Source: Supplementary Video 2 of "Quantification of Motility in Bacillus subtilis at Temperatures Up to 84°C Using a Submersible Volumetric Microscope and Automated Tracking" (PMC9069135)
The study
The authors submerge a digital holographic microscope in a heated water bath, record bacteria in a 1 mm deep chamber at a series of temperatures, and track individual cells to measure how they move.

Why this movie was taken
It is the live-cell recording at 28 °C, the lowest temperature in the analysed series. Wild-type B. subtilis (type strain ATCC 6051), grown to mid-log phase, is diluted in motility medium. There is no stain or fluorescent marker. Holograms taken with a 520 nm laser are background-subtracted and reconstructed numerically in amplitude; the grey levels show this amplitude. A single panel shows part of the field at one focal plane, with no tracks drawn. Recorded at 15 frames/s, so 225 frames would be about 15 s if none were dropped. Lateral resolution about 1 µm. Scale bar 20 µm.

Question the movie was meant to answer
At 28 °C, which cells, if any, swim actively, and how do they move?

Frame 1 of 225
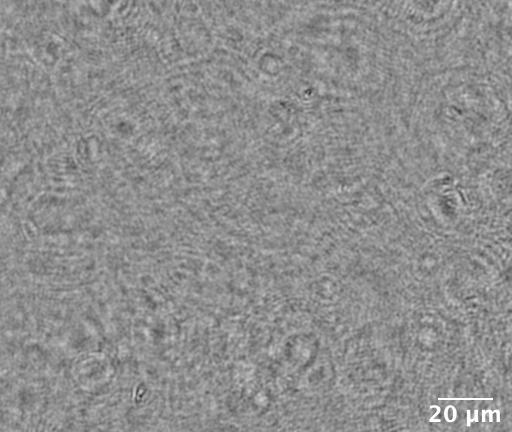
Each cell here is a free Bacillus subtilis rod, typically a few µm long and just under 1 µm wide, suspended in a chamber deep enough for it to swim in three dimensions. In other work, each motile cell carries many flagella along its sides, turned by membrane motors that draw mainly on the proton gradient. When the motors turn counterclockwise, the helical filaments bundle and push the rod through a run; when some reverse, the bundle loosens and the cell tumbles to a new heading. Mid-log cultures are also known to be mixed: the sigma factor SigD switches on flagellar genes in some cells, while others stay non-motile, often in chains. The recording at 28 °C asks which cells swim and how, giving a cool reference before heating changes motor speed, viscosity and eventually protein stability.

In this frame the cells are sparse and well separated, so each should swim largely independently. Two compact, high-contrast bodies, one above mid-field and one at the lower left, are probably rods near the focal plane; the many concentric rings are probably diffraction from cells at other depths. Flagella are too thin to see, and one frame cannot separate a swimmer from a drifting or stuck cell.

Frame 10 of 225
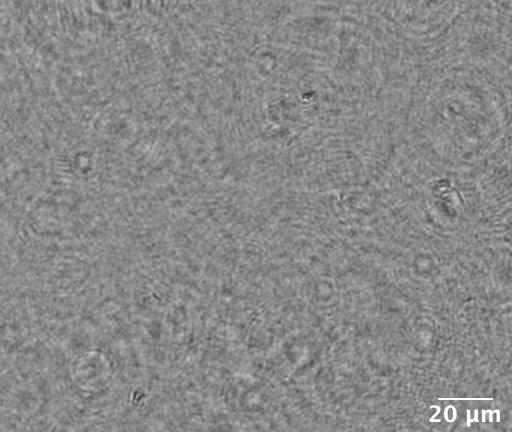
At least one cell in this population is probably swimming at 28 °C. The rod to the left of mid-field travels about 6 µm over roughly 0.6 s, near 10 µm/s in the image plane if no frames were dropped. It covers most of that distance in the second half, along a fairly steady heading, while its diffraction rings shrink to a compact core, so it is also changing depth. A rod of this size should diffuse only about a micrometre in that time, so a bundle of flagella pushing it through a run is the likely cause.

The two cells near focus and the traceable ringed cells each shift only about 1 µm, all with a slight leftward component. A slow shared drift is therefore possible, but it is far too slow to explain the swimmer's path. The slower cells may be non-motile, between runs, or swimming mainly along the optical axis. The lower-left rod changes its diffraction pattern, probably by tilting or shifting in depth; no tumble can be identified.

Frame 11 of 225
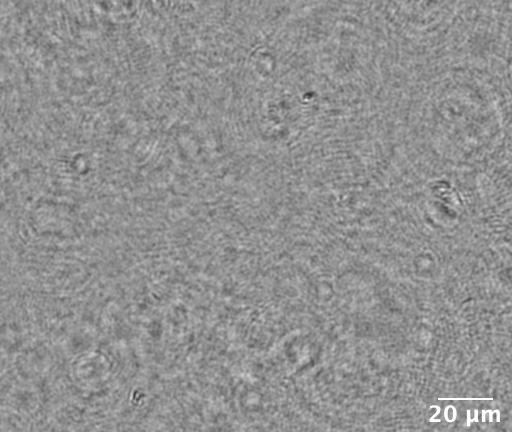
Little changes in the population over this single step of about 67 ms, and that is expected: a rod swimming at 10-20 µm/s would cover only about 0.7-1.3 µm, close to the lateral resolution, while diffusion would move it only a few tenths of a micrometre. The left swimmer's centre shifts about 1 µm and its ring becomes less even, so its flagellar bundle is probably still driving it while its depth or tilt changes. One step this small cannot fix its speed or show a tumble.

The two compact cells and the ringed cells at other depths hold position to within a fraction of a micrometre, a step too short to reveal any slow drift. A thin streak at the right, roughly 3-4 µm long, looks slightly sharper but stays in place; it may be a rod lying nearly in the focal plane. Whether these slower cells are non-motile or only briefly not advancing remains open.

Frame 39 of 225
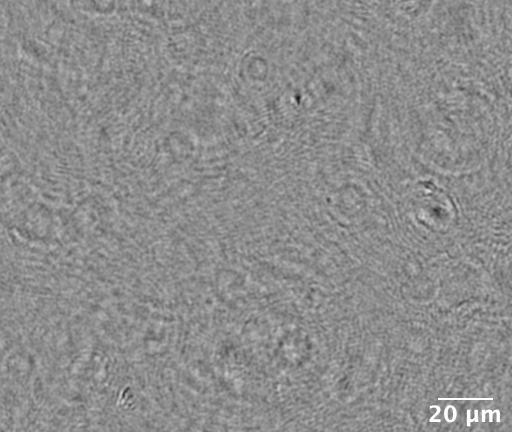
The left swimmer leaves the focal region on a run, while most traceable cells are mainly carried along. Over the first 0.6 s or so, the swimmer covers about 7 µm leftward and toward the lower field on a nearly straight path, and its rings widen and fade as it changes depth. By the end it can no longer be followed. Its flagellar bundle is probably still driving it, with no visible tumble.

The two compact rods, the small body right of mid-field and several ringed cells all shift leftward, mostly by 3-4 µm in about 1.9 s. They share a drift near 2 µm/s, probably slow convection or instrument drift. After subtracting it, these cells keep only about a micrometre of motion, which diffusion could explain, so sustained lateral swimming is unlikely here. The upper compact rod changes its diffraction pattern, consistent with passive tilting. The swimmer's speed relative to the fluid is nearer 10 µm/s.

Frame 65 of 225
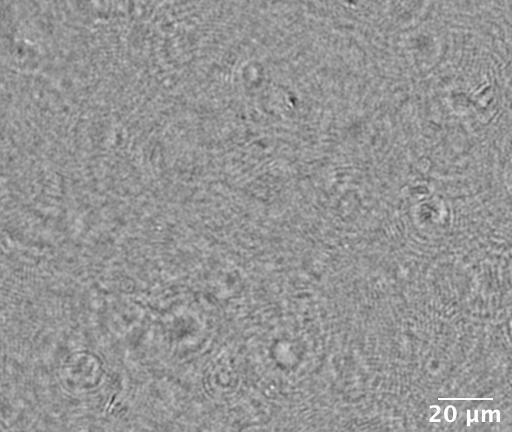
More cells now show themselves as swimmers, so active motility at 28 °C is not confined to the first one. Along the top edge, one rod advances leftward by about 15 µm in just over 1 s, at a steady 13 µm/s or so. Another enters from the right edge late in the interval and covers about 8 µm in 0.6 s. Both head roughly with the drift but move several times faster, so flagellar bundles are probably driving their runs. A third crosses the drift: near the left edge a ringed cell sharpens and fades again while moving about 17 µm toward the lower field in 1 s, so it swims obliquely through the focal plane. It may be the earlier left swimmer returning.

The right-hand rod's streaks turn from oblique to nearly in line with its path and back, while its course barely bends. A flagellar bundle inclined to the body makes it wobble in simulations of *B. subtilis*-like cells [PMC7940165], which fits better than a tumble, though this frame rate may undersample it. A diffuse dark pattern also begins crossing the lower left, perhaps another swimmer still far from focus.

The two compact rods and the ringed cell at the right shift only 2-4 µm in 1.7 s, so drift and diffusion still account for them. A ringed cell in the lower centre appears with little lateral movement, perhaps changing depth.

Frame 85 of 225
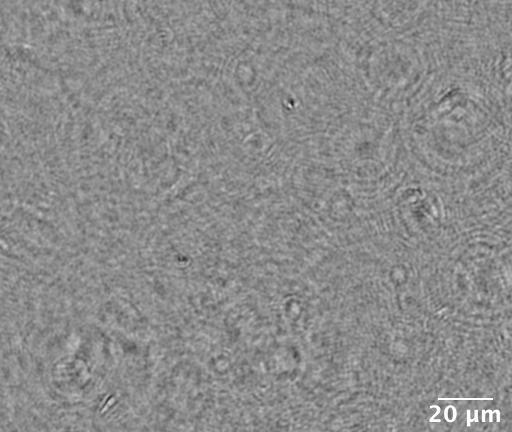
The *B. subtilis* cell behind the diffuse dark pattern in the lower left gives the clearest evidence of swimming so far, because its path crosses the drift rather than following it. It travels about 25 µm toward the upper field in 1.3 s, near 19 µm/s, while its broad diffraction pattern contracts to a compact core, so it is also swimming into the focal plane. That is far beyond diffusion, so bundled flagella are probably driving a run. It advances less at the end, near 10 µm/s, perhaps the start of a change of course, but no tumble can be identified.

A second, smaller dark core in the lower right also crosses the drift, rising about 25 µm in 1.2 s, near 20 µm/s, on a nearly straight run past a ringed cell that stays behind. The right-hand swimmer covers about 13 µm, near 10 µm/s, as its streaks keep changing tilt and its rings spread.

The two compact rods shift only 1-1.5 µm and the ringed cells at the right a little over 2 µm, so the slow drift continues and diffusion can account for the difference. None of them is swimming laterally.

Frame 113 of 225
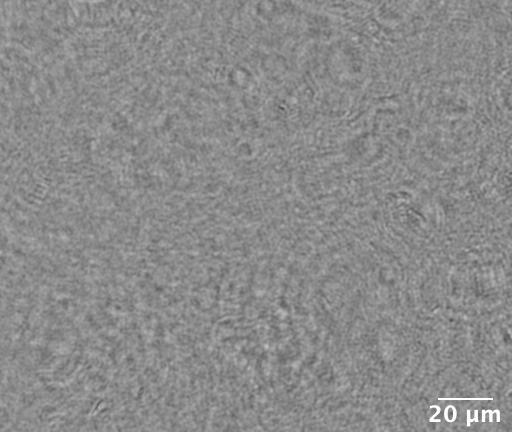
The strongest swimmer appears to change course and then start a fresh run. The cell that came into focus left of centre hesitates, covering only about 3 µm in the first 0.3-0.4 s. It then sets off up and to the right, on a heading turned from its earlier one, while its compact core opens into broad streaks as it leaves the focal plane. Slowing followed by a new heading is what a tumble would give, as the flagellar bundle loosens and re-forms, but the flagella are unseen and a smooth turn in depth could look similar. It then covers more than 40 µm in 0.8 s at a steady 50 µm/s or so, which a diffraction pattern shifting with tilt and depth could inflate.

A second fast cell is probably present: a faint, thin streak left of centre rises obliquely about 30 µm in 0.5 s, again above 50 µm/s. The right-hand swimmer continues leftward for about 20 µm at 11-12 µm/s, its streaks still swinging.

The two compact rods move leftward about 2-3 µm in 1.8 s, so they are still only drifting. All cells fade together in the last frame, whatever their depth, so this is an imaging change and not a response.

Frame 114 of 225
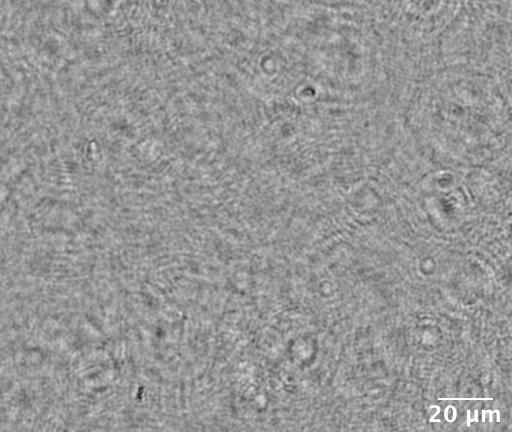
The *B. subtilis* cells do not swim or get swept to new places here: the recording returns to its start. The compact rods, the left swimmer and the ringed cells all reappear where they stood in the first frame, and the cells that had swum in since are absent. The 11-15 µm jump up and to the right therefore only undoes the slow leftward drift and reports no jolt, surge of flow or flagellar activity. The fade just before has the same cause: that frame blends the last view with this new one.

The cells' cores and rings look different from the first frame, with the upper and lower-left rods darker and several small rings brighter. The same instants are therefore probably shown again from a reconstruction at a slightly different depth. What follows can test the earlier swims at a second focal plane, but it cannot add independent cells or events.

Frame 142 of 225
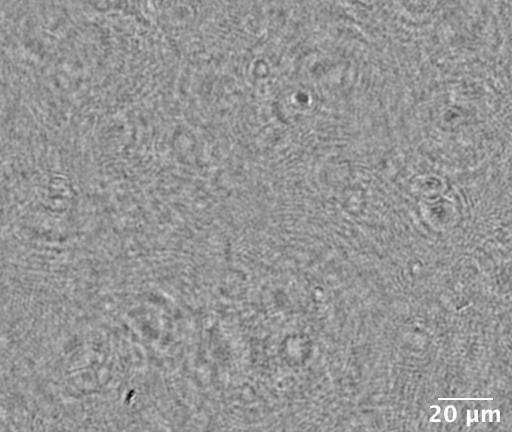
The *B. subtilis* rod that opened the recording near the left edge can be followed for longer at this second focal setting, so its run is better supported. It covers about 20 µm leftward and toward the lower field in 1.9 s, near 10 µm/s, or roughly 9 µm/s after removing drift. Its pattern contracts to a compact core and then spreads into broad stripes, so it probably crosses the focal plane obliquely. It advances steadily for about 1.5 s, which suggests that its flagellar bundle stays together; the broad stripes then make its position too vague to tell slowing from motion in depth.

The two compact rods and several ringed cells at other depths shift about 3-3.5 µm leftward and slightly downward, near 1.5-2 µm/s, the same drift seen at these instants before. The lower-left rod tilts while being carried, and the two small ringed cells right of centre change their patterns; rotation or slow movement in depth could explain both without motor-driven swimming.

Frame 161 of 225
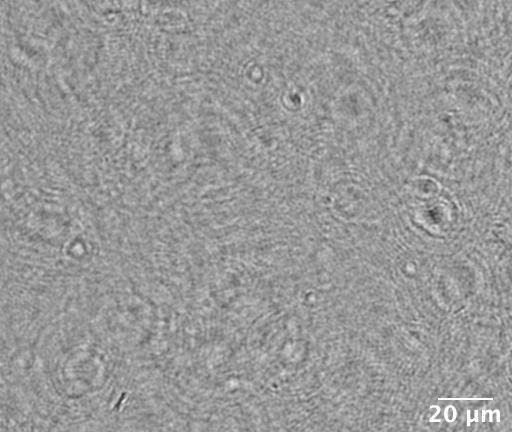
A *B. subtilis* cell near the left edge swims through depth into focus, the same crossing seen in the first showing and now with higher contrast. It becomes traceable as a faint ring about 0.4 s in, then moves roughly 15 µm toward the lower field in 0.9 s, near 17 µm/s, contracting to a compact ringed core by the end. Its course runs across the mainly leftward drift and is far too long for diffusion, so a flagellar bundle is probably driving it. It emerges within several micrometres of where the earlier left swimmer became too diffuse to follow, so the two may be one cell that turned while out of focus.

The two compact rods still travel with the drift, about 2.5-3 µm in 1.3 s, and neighbouring ringed cells shift about 2 µm. The lower-left rod's streaks lengthen as its pattern changes, which passive rotation could account for. A small ring in the lower centre appears too briefly to link into a run.

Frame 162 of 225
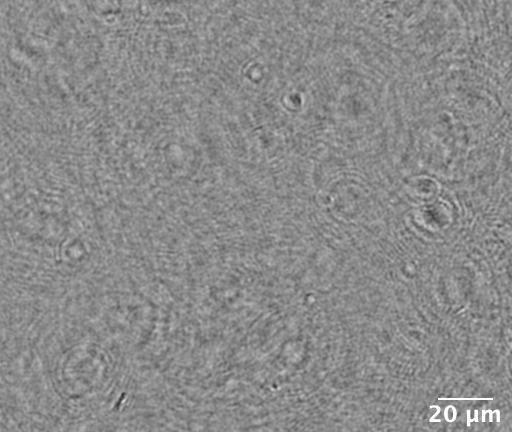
The *B. subtilis* cell that had just swum into focus near the left edge is probably still on its run, now passing out of focus. Its centre shifts about 1.5-2 µm, leftward and toward the lower field, in this 67 ms step, and its compact core opens into a wider, fainter ring. That equals roughly 20-30 µm/s, consistent with its earlier 17 µm/s given the resolution limit. The step points more leftward than the cell's previous path, but one displacement this small cannot separate a turn or tumble from body wobble or a tilting diffraction pattern.

The two compact rods and the ringed cells at the right hold position to within about half a micrometre, as slow drift predicts. The thin streak at the right rearranges its bright and dark bands without clear lateral movement, so that rod may have tilted or shifted slightly in depth; brief diffraction overlap is also possible, and swimming need not be involved.

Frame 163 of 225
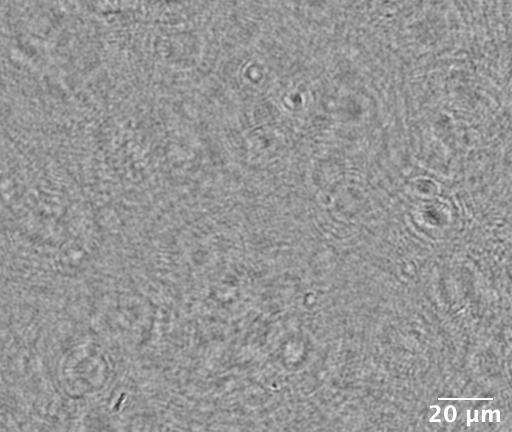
The left-edge *B. subtilis* swimmer is probably still moving away from the focal plane, because its core and rings fade sharply into a faint, diffuse patch in this 67 ms step. The patch lies roughly 2 µm further toward the lower field, in line with the cell's earlier run. That makes the leftward step just before more likely body wobble or a shifting diffraction pattern than a tumble, although a centre this blurred cannot give a reliable speed.

The other traceable cells show no lateral swimming. The lower-left rod and the ringed cells at the right hold position, and the upper compact rod moves by no more than about 1 µm while its pattern changes. In the lower centre, the small ringed cell stays put as its dark rim becomes more complete, which a slight tilt or depth change could explain. Whether such cells lack flagella, have idle motors or are between runs remains unresolved.

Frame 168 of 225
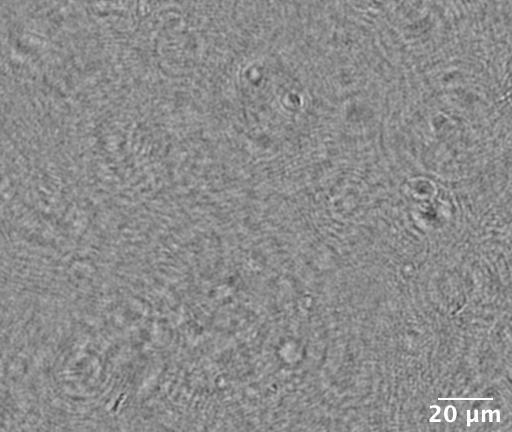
At least one *B. subtilis* cell is still swimming near the left edge. Its ring sharpens briefly and fades again while moving about 6-7 µm in 0.33 s, mainly toward the lower field, near 20 µm/s and in line with its earlier run. That fits a flagellar bundle still driving the cell out of focus, and the same course appears at these instants in the first showing. A slight turn back toward mid-field near the end is possible, but the centre is then too faint to be sure.

In the lower centre, a small ring sharpens with only a few micrometres of sideways travel, suggesting that another cell moves mainly in depth, by swimming or slower passive motion. A bright streak at the right edge marks the rod seen entering there in the first showing.

The two compact rods shift less than about 1 µm, as slow drift predicts. The thin rod at the right gains a paired dark-and-bright outline almost in place, and the broad ring beside the lower-left rod breaks into faint stripes. Tilting or small depth changes could explain both without lateral propulsion.

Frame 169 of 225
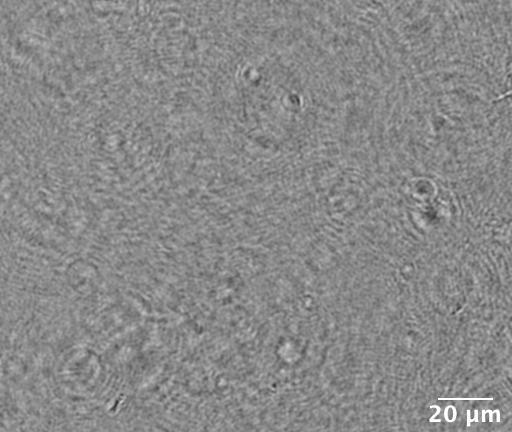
The *B. subtilis* rod that entered at the right edge in the first showing now enters again at the second focal setting. Its streak, only hinted at one frame earlier, lengthens and brightens, and its leading tip advances about 1-1.5 µm leftward in 67 ms. Taken alone that would be 15-20 µm/s, faster than the 10 µm/s or so already measured for this cell, so part of the advance probably comes from the streak lengthening as more of the rod enters or tilts into focus. A flagella-driven run is still the likely cause, as the cell goes on moving well faster than the drift.

The faint ring near the left edge, belonging to the swimmer there, widens with its centre shifting by no more than about 1 µm, consistent with continued movement out of focus. In the lower left, the diffuse texture rearranges without forming a compact core, and no run can be traced there in one step.

The two compact rods and the ringed cells at the right stay within about 1 µm, so they still show no lateral swimming.

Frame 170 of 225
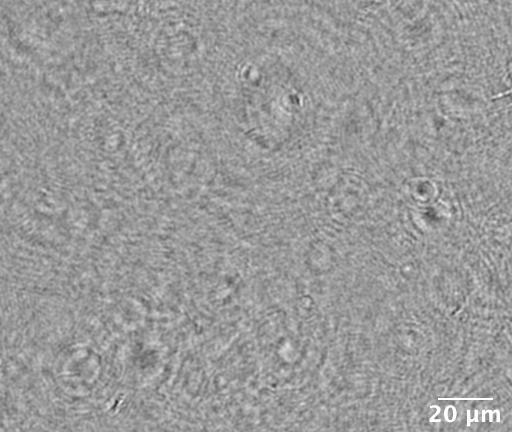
The *B. subtilis* rod at the right edge continues into view on its run. Its leading tip advances about another 1-1.5 µm leftward in 67 ms while the streak keeps nearly the same heading and gains a sharper dark companion line. A repeated step on one heading fits a flagella-driven run better than tilting alone, and the first showing already has this cell travelling well faster than the drift. Most of the rod still lies outside the field, so the tip overstates its speed.

The faint ring of the left-edge swimmer is hard to make out, probably because that cell has moved farther from focus; this does not show that its motors stopped. In the lower left, a diffuse dark patch emerges beside the broad ringed cell. In the first showing this patch was the out-of-focus pattern of the cell that swam up into the focal plane, so it marks the start of that run.

The two compact rods and the ringed cells at the right stay within about 1 µm, again without resolvable lateral swimming.

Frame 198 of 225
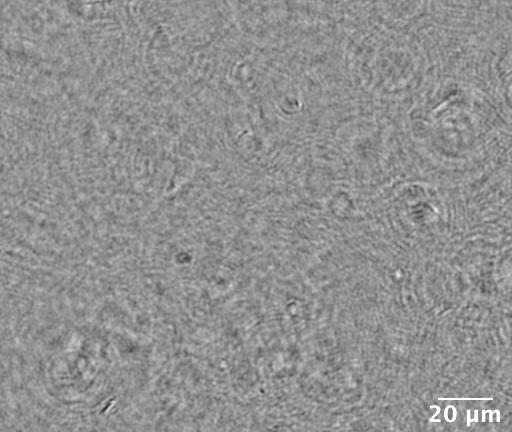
The *B. subtilis* cell behind the diffuse dark patch in the lower left makes the same upward run as in the first showing, so this is a second view of one swimmer. It ends about 38 µm away toward the upper field after 1.9 s, near 20 µm/s, while contracting to a small core as it swims into focus. Its path bends from obliquely rightward to nearly straight up, and it slows to about 10 µm/s or less at the end. Bundled flagella probably drive it; the bend and slowing could be gradual steering or motion in depth, and no tumble is clear.

The small dark core in the lower right again rises about 25 µm in 1.2 s on a nearly straight run. The right-edge rod advances at roughly 10 µm/s, its streaks swinging repeatedly while its course stays nearly straight, suggesting body wobble.

A small ringed cell in the lower middle brightens, then fades after travelling only about 5-6 µm, probably crossing the focal plane. The two compact rods shift about 1-2.5 µm and ringed cells about 3 µm, still consistent with drift and diffusion.

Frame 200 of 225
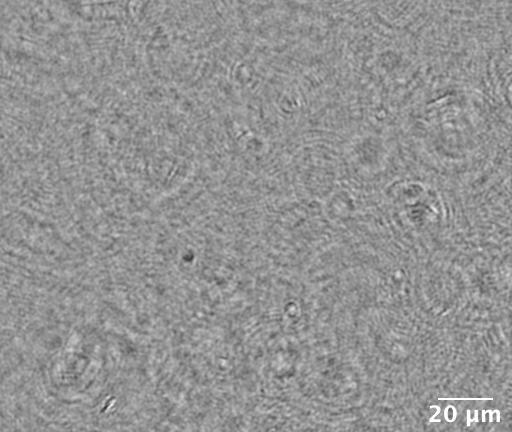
The *B. subtilis* cell that swam up from the lower left has nearly stalled, as it did at this point in the first showing. Its core first darkens almost in place and then shifts rightward, for a total of only about 1-1.5 µm in 0.13 s, which body wobble, tilting or diffusion plus localisation error could give without a new run. The core is darkest midway and then shrinks, consistent with the cell crossing or grazing the focal plane. Coming after its slowing, the pause could be the start of a tumble in which the flagellar bundle loosens, or a turn into the optical axis.

The right-hand swimmer advances leftward by about 1-2 µm as its streak tilts closer to horizontal, again consistent with body wobble. The two compact rods stay in place. In the lower centre, the small ring becomes rounder with almost no travel, probably through tilting or a slight depth change.

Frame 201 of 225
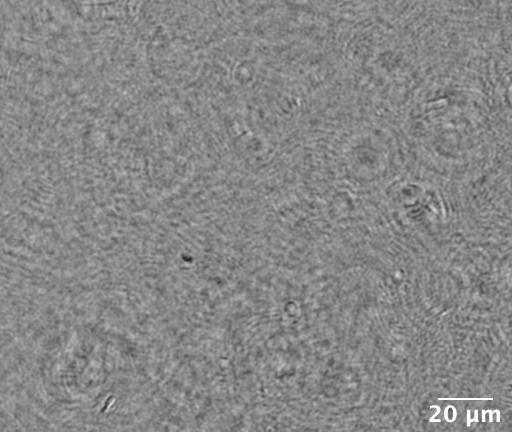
The *B. subtilis* cell that swam up from the lower left still makes no headway. Its dark core moves less than about 1 µm in this 67 ms step, slightly back toward the left and lower field, and stretches from a rounded spot into a more rod-like shape. The cell is probably turning to lie across the focal plane, which would also shift its apparent centre. A stall with reorientation fits a tumble, in which the flagellar bundle loosens, but motion in depth, wobble or passive tilting could look the same.

The right-hand swimmer's streaks shift about 1-2 µm leftward and downward as its bright and dark bands rearrange, compatible with a continuing run and body wobble. The lower-left rod, the small ring in the lower centre and the thin rod at the right stay in place, so they show no lateral swimming.

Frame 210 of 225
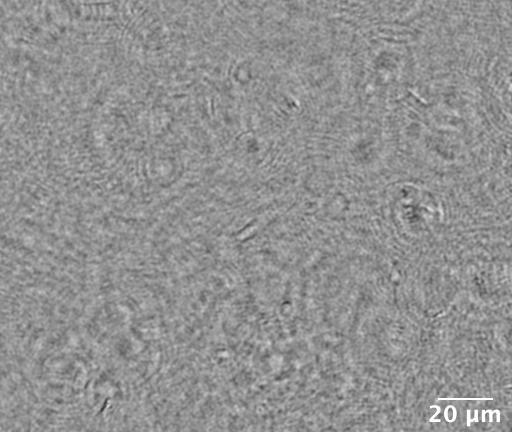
The *B. subtilis* cell that swam up from the lower left now reorients and sets off on a fresh run, the departure already seen in the first showing and here viewed at a second focal setting. Its core advances only about 2 µm in the first 0.2 s while changing from a dark spot to a short upright streak. It then covers roughly 22 µm up and to the right in 0.4 s, its streaks now nearly in line with its path. A flagellar bundle loosening and re-forming would explain this, although a turn through depth remains possible. The apparent speed, near 50 µm/s, matches the first showing, so it does not depend on one focal setting, and no recording gap explains it because the other cells drift only about 0.5-1 µm.

The right-hand swimmer moves several micrometres leftward, then nearly stops for about 0.4 s as its streak swings to a steep tilt. It may be tumbling, wobbling slowly or swimming in depth. The upper compact rod hardly moves.

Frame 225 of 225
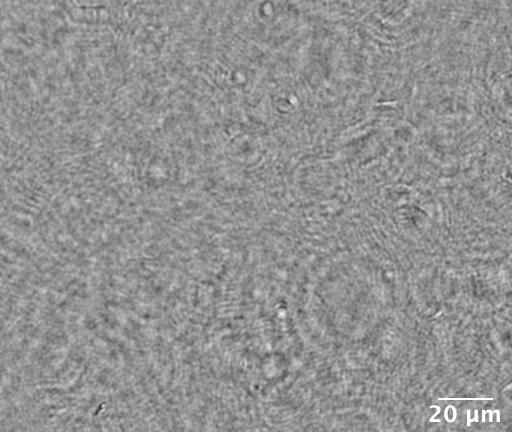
The *B. subtilis* cell that had just reoriented holds its fast run, confirming at a second focal setting what the first showing gave. It continues up and to the right for another 22 µm or so in 0.4-0.5 s, near 50 µm/s, as its rod-like streaks broaden into faint stripes, so its flagellar bundle is probably driving it out of focus. A similar speed over this longer track and at both settings makes a brief artefact less likely, though shifting diffraction may still inflate it.

The right-hand swimmer covers about 10 µm leftward in 1 s while its streak swings through several tilts. Resuming its old heading after the pause fits a slow body wobble or depth excursion better than a tumble. Near the top edge, a faint ring contracts to a compact one while moving upward, tentatively another swimmer entering focus.

The two compact rods shift only about 1-3 µm, as drift predicts. This movie therefore shows a mixed population within one stretch of about 7.5 s, but cannot say whether its non-advancing cells lack flagella or have idle motors.

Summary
*Bacillus subtilis* swims when membrane motors turn its flagella into a bundle that pushes the rod through runs; in other work, a motor reversal loosens the bundle and the cell tumbles. Flagella are invisible here, so only cell movement reports their work. The movie shows one stretch of about 7.5 s twice: from frame 114 the same cells repeat the same paths, probably reconstructed at a slightly different depth. A rod at the left swims from the start, near 10 µm/s. At 3-4.5 s others cross the focal region at the left edge, along the top edge and from the right edge, mostly at 10-20 µm/s in projection. From about 4 s one cell rises some 38 µm from the lower left, stalls near 5.7 s, reorients and departs at 6-7 s near 50 µm/s; another rises about 25 µm in the lower right. The rod from the right edge covers about 40 µm in its last 3.5 s, near 11 µm/s. Meanwhile, two compact rods and several ringed cells drift at 1-2 µm/s. The common jump near 7.5 s is the return to the start, not motion of the cells.

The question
The movie answers this partly. Some cells clearly swim at 28 °C: their paths outrun or cross the drift (frames 1-112, seen again in 114-225). They make fairly straight runs, often oblique in depth, with bends and occasional pauses. One turn, at frames 85-97 and again at 198-210, resembles a tumble, but it is a single event seen twice and a turn through depth is possible. The compact rods and several ringed cells show no sustained lateral swimming once drift is allowed for. The few visible swimmers, some perhaps the same cell, and the hidden depth motion give neither true three-dimensional speeds nor a reliable motile fraction, and nothing here compares 28 °C with warmer conditions.

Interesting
First, one cell appears to move faster after reorienting, from 10-20 to about 50 µm/s, and a faint thin streak left of centre rises at a similar speed. The first cell's flagella may have re-formed a better bundle, or its run may simply lie more nearly in the focal plane. Both showings give the same speed, so a recording gap is unlikely, but confidence in the cause is low because shifting diffraction could inflate speed; three-dimensional tracking with labelled flagella would test it.

Second, the rod entering at the right edge swings its streaks repeatedly while keeping its course, and pauses once before resuming the same heading. A bundle inclined to the body makes *B. subtilis*-like cells wobble in simulations [PMC7940165], and a brief motor slowdown could cause the pause. The swinging is well supported, its cause less so, because 15 frames/s may undersample body rotation; faster imaging with labelled flagella would separate these.

Third, swimmers and non-advancing cells coexist for about 7.5 s in the same medium. *B. subtilis* populations are known to split between motile and biofilm-forming states [PMC6282208], so this could reflect cells with flagellar genes off, idle motors or flagella lost in handling. The coexistence is fairly certain, the cause unknown; a flagellin reporter with flagellar staining, followed by tracking, would distinguish them.

